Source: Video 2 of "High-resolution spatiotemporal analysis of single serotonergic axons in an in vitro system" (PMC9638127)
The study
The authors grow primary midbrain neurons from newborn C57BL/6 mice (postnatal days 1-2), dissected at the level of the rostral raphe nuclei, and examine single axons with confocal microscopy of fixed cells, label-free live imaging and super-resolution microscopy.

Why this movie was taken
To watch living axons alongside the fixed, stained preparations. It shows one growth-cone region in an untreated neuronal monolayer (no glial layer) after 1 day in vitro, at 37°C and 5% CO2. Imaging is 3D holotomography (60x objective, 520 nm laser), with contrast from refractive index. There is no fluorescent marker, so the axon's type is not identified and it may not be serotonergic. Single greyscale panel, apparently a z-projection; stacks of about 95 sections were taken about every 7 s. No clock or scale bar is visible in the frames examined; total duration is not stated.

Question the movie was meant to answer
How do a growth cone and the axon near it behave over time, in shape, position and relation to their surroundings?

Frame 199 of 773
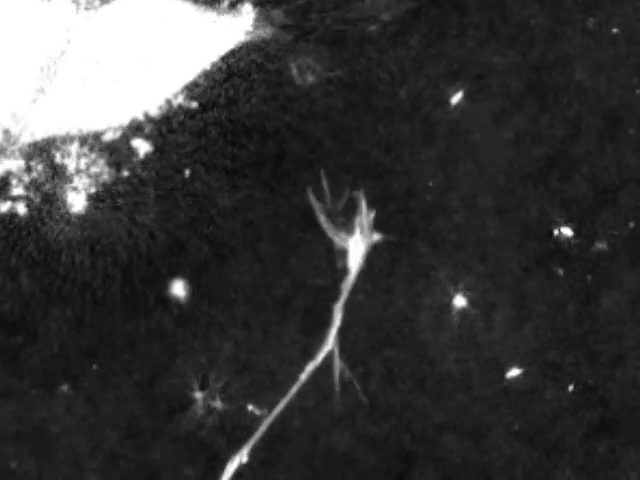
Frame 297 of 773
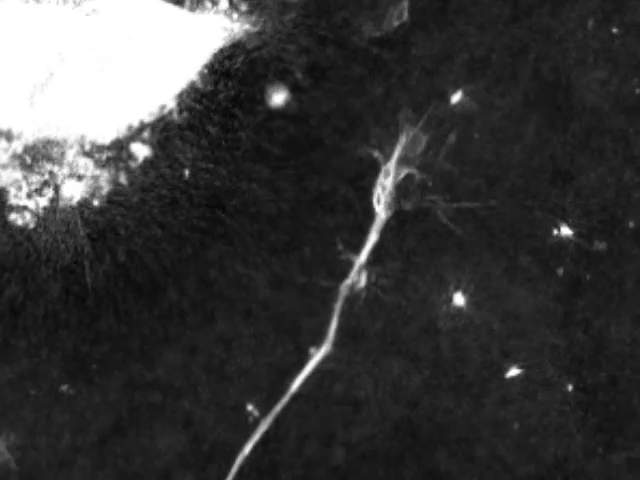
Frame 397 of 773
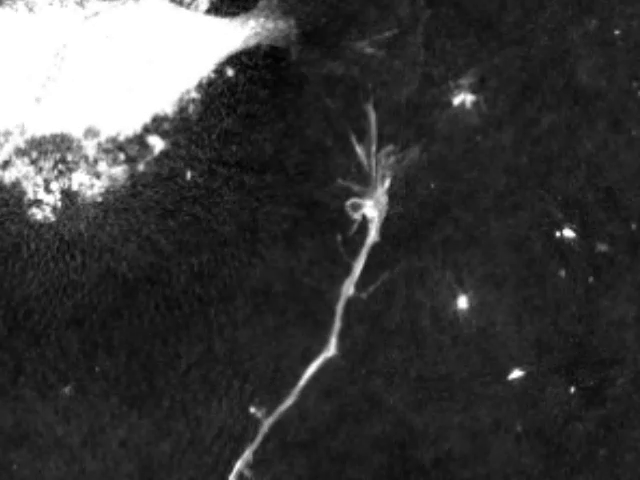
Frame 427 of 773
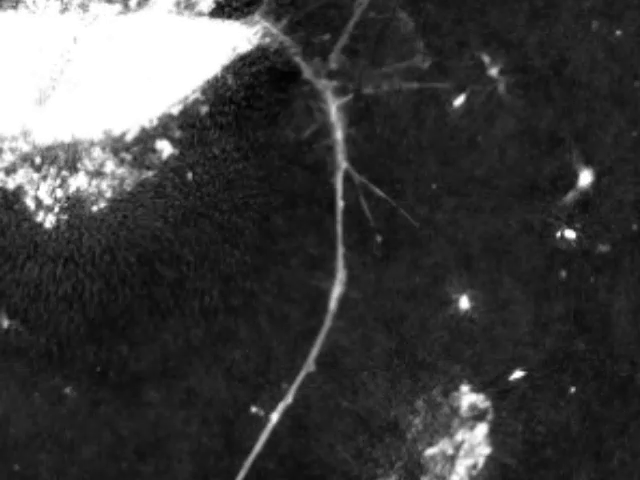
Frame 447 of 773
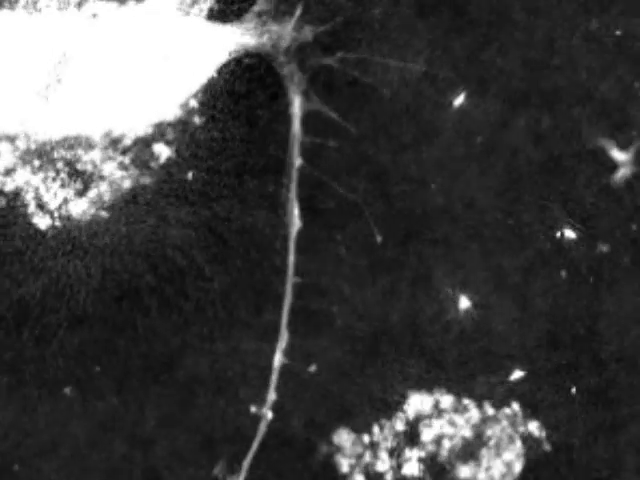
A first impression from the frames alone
Lateral anchors may mark former growth-cone pause sites and shaft bends. Seen: the speck left near the cone's neck appears where the stalled neck lay at 397 and stays fixed from 420 to the end. Another speck lies where the shaft bent during 199-397. Threads later run to these places, with a third between them close to where the cone dwelled early on; at 706-728 the three are roughly evenly spaced along the shaft. Inference: pausing may deposit adhesions that outlast the cone's departure and later resist sideways motion, so the axon carries a mechanical record of where it stalled. Three sites in one axon are too few to establish regular spacing.

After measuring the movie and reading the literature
Axon tether points are not shown pause marks
When one growing nerve fibre swung sideways it stayed tied by thin threads to fixed spots on the dish, but these spots did not match where its tip had dwelled, and a spot was already visible at the clearest site before the tip stalled there.

A growing axon lay across bare substrate for about 400 frames; its tip then caught a neighbouring cell mass and the shaft was pulled left, tied by thin threads to spots left behind. The first reader proposed that these spots record where the growth cone paused and where the shaft bent.

What speaks against that comes first. Cone occupancy at the four sites on the shaft path is no higher than at random points on the same path (0.114 against 0.153, p = 0.68). With four sites in one axon this is weak evidence, but it gives the idea no support. The one bend kept no lasting foot: the lower speck is 26 px, about 2.6 µm, away, and the bend site returns to blank level. The cone was never near the lower speck in this movie, so any pause there happened before recording.

The spots themselves are real. Two bright feet hold position to about 0.5 px from frame 433 on, far above blank contrast. The upper is exposed between 397 and 401, the lower near 431. There are five sites rather than three, two bright and three faint or transient, one of them 23 px off the shaft path. Neighbour gaps are 3.2 to 5.9 µm, and the three 'evenly spaced' ones are really 8.7 and 5.9 µm apart.

At one of the five sites, the upper, a spot appears in frames 15-45, while the edge of the cone body was about 3-5 µm short; the body first reached it at frame 71. Contrast was low at frames 7, 11 and 19 and steadily high from 23, unlike a constant debris speck. That favours a contact made by an exploring protrusion. But protrusions also cross the site in those frames, the spot is later hidden, and old debris is not excluded.

Seen: fixed feet, threads, release from the tip side, an early spot at one site. Untested: adhesion, tension, who made the feet, and whether dwell helps them last; the upper foot does lie 13 px from the dwell peak.

The source paper already publishes the core: Fig. 7 marks this very site, gives 2-6 µm spacing and 10 µm tethers, and the text suggests protrusion contacts become adhesion sites. Figs 3, 6 and 8 add related contacts; pausing and bends are not mentioned. Overrun filopodial contacts are known in fibroblasts (PMC4167701). Videos 1 and 3 contain no comparable swing, so repetition is untested.

Verdict: real tethers, largely published; a record of pauses and bends is not supported in this one axon.

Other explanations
1. Pausing or bending deposits the anchors (first reader), about 10%. For: the upper foot is 13 px from the dwell peak and lay at the neck before departure. Against: sites are no richer in cone dwell than random path points (p = 0.68, n = 4 on-path sites); lower site occupancy 0.00, with the cone edge at least 58 px away in frames 1-61, so its pause history predates the movie; the bend kept no lasting foot.

2. Pre-existing specks on the coating to which the axon stuck, about 20%. For: the field has other small fixed specks; a spot is seen very early at the upper site. Against: low contrast at frames 7, 11 and 19, then at least 40 from 23 on, while the debris control is steady. Only 3 early frames carry that argument. The lower foot cannot be judged.

3. Projection, compression or display artefact, under 5%. Against: stable position, high contrast, threads that follow the shaft.

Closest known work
Nearest: PMC9638127 (source, opened): same axon, feet, tethers, spacing and fixed anchors, and the idea that protrusion contacts become adhesion sites. Left as new: only the early spot at one of its sites and the negative dwell test.

PMC4167701 (opened, passages): in spreading fibroblasts, filopodial integrin adhesions are overrun by the lamellipodium and grow when it stops; fast overrun without pausing makes them fail. Same order of contact, overrun, dwell. Differs: fibroblasts, integrin label, no tethers. It also keeps a role for pausing alive.

PMC10376711 (review, opened, passages): growth-cone point contacts; matched passages do not describe tethered remnants.

PMC3012734 (opened, passages): filopodia make discrete contacts on laminin patterns; no remnant feet in what I read.

Not opened (search text only): PMC5478281, axon-axon zippering under tension; PMC9786993, migrasomes on retraction fibres.

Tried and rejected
Width-based cone-neck detection was unstable and was replaced by an opened-mask cone core. Maximum-turn detection of the shaft kink was dominated by the border of the trace and failed after frame 437, so no kink measurement is claimed. Site brightness before 399 is uninformative where the axon covers the site. Frame-to-time conversion was inconsistent between figure labels and the 7 s cadence, so frames are reported. The earlier wording that the upper foot definitely 'predates the stall' is narrowed to a spot at that site.

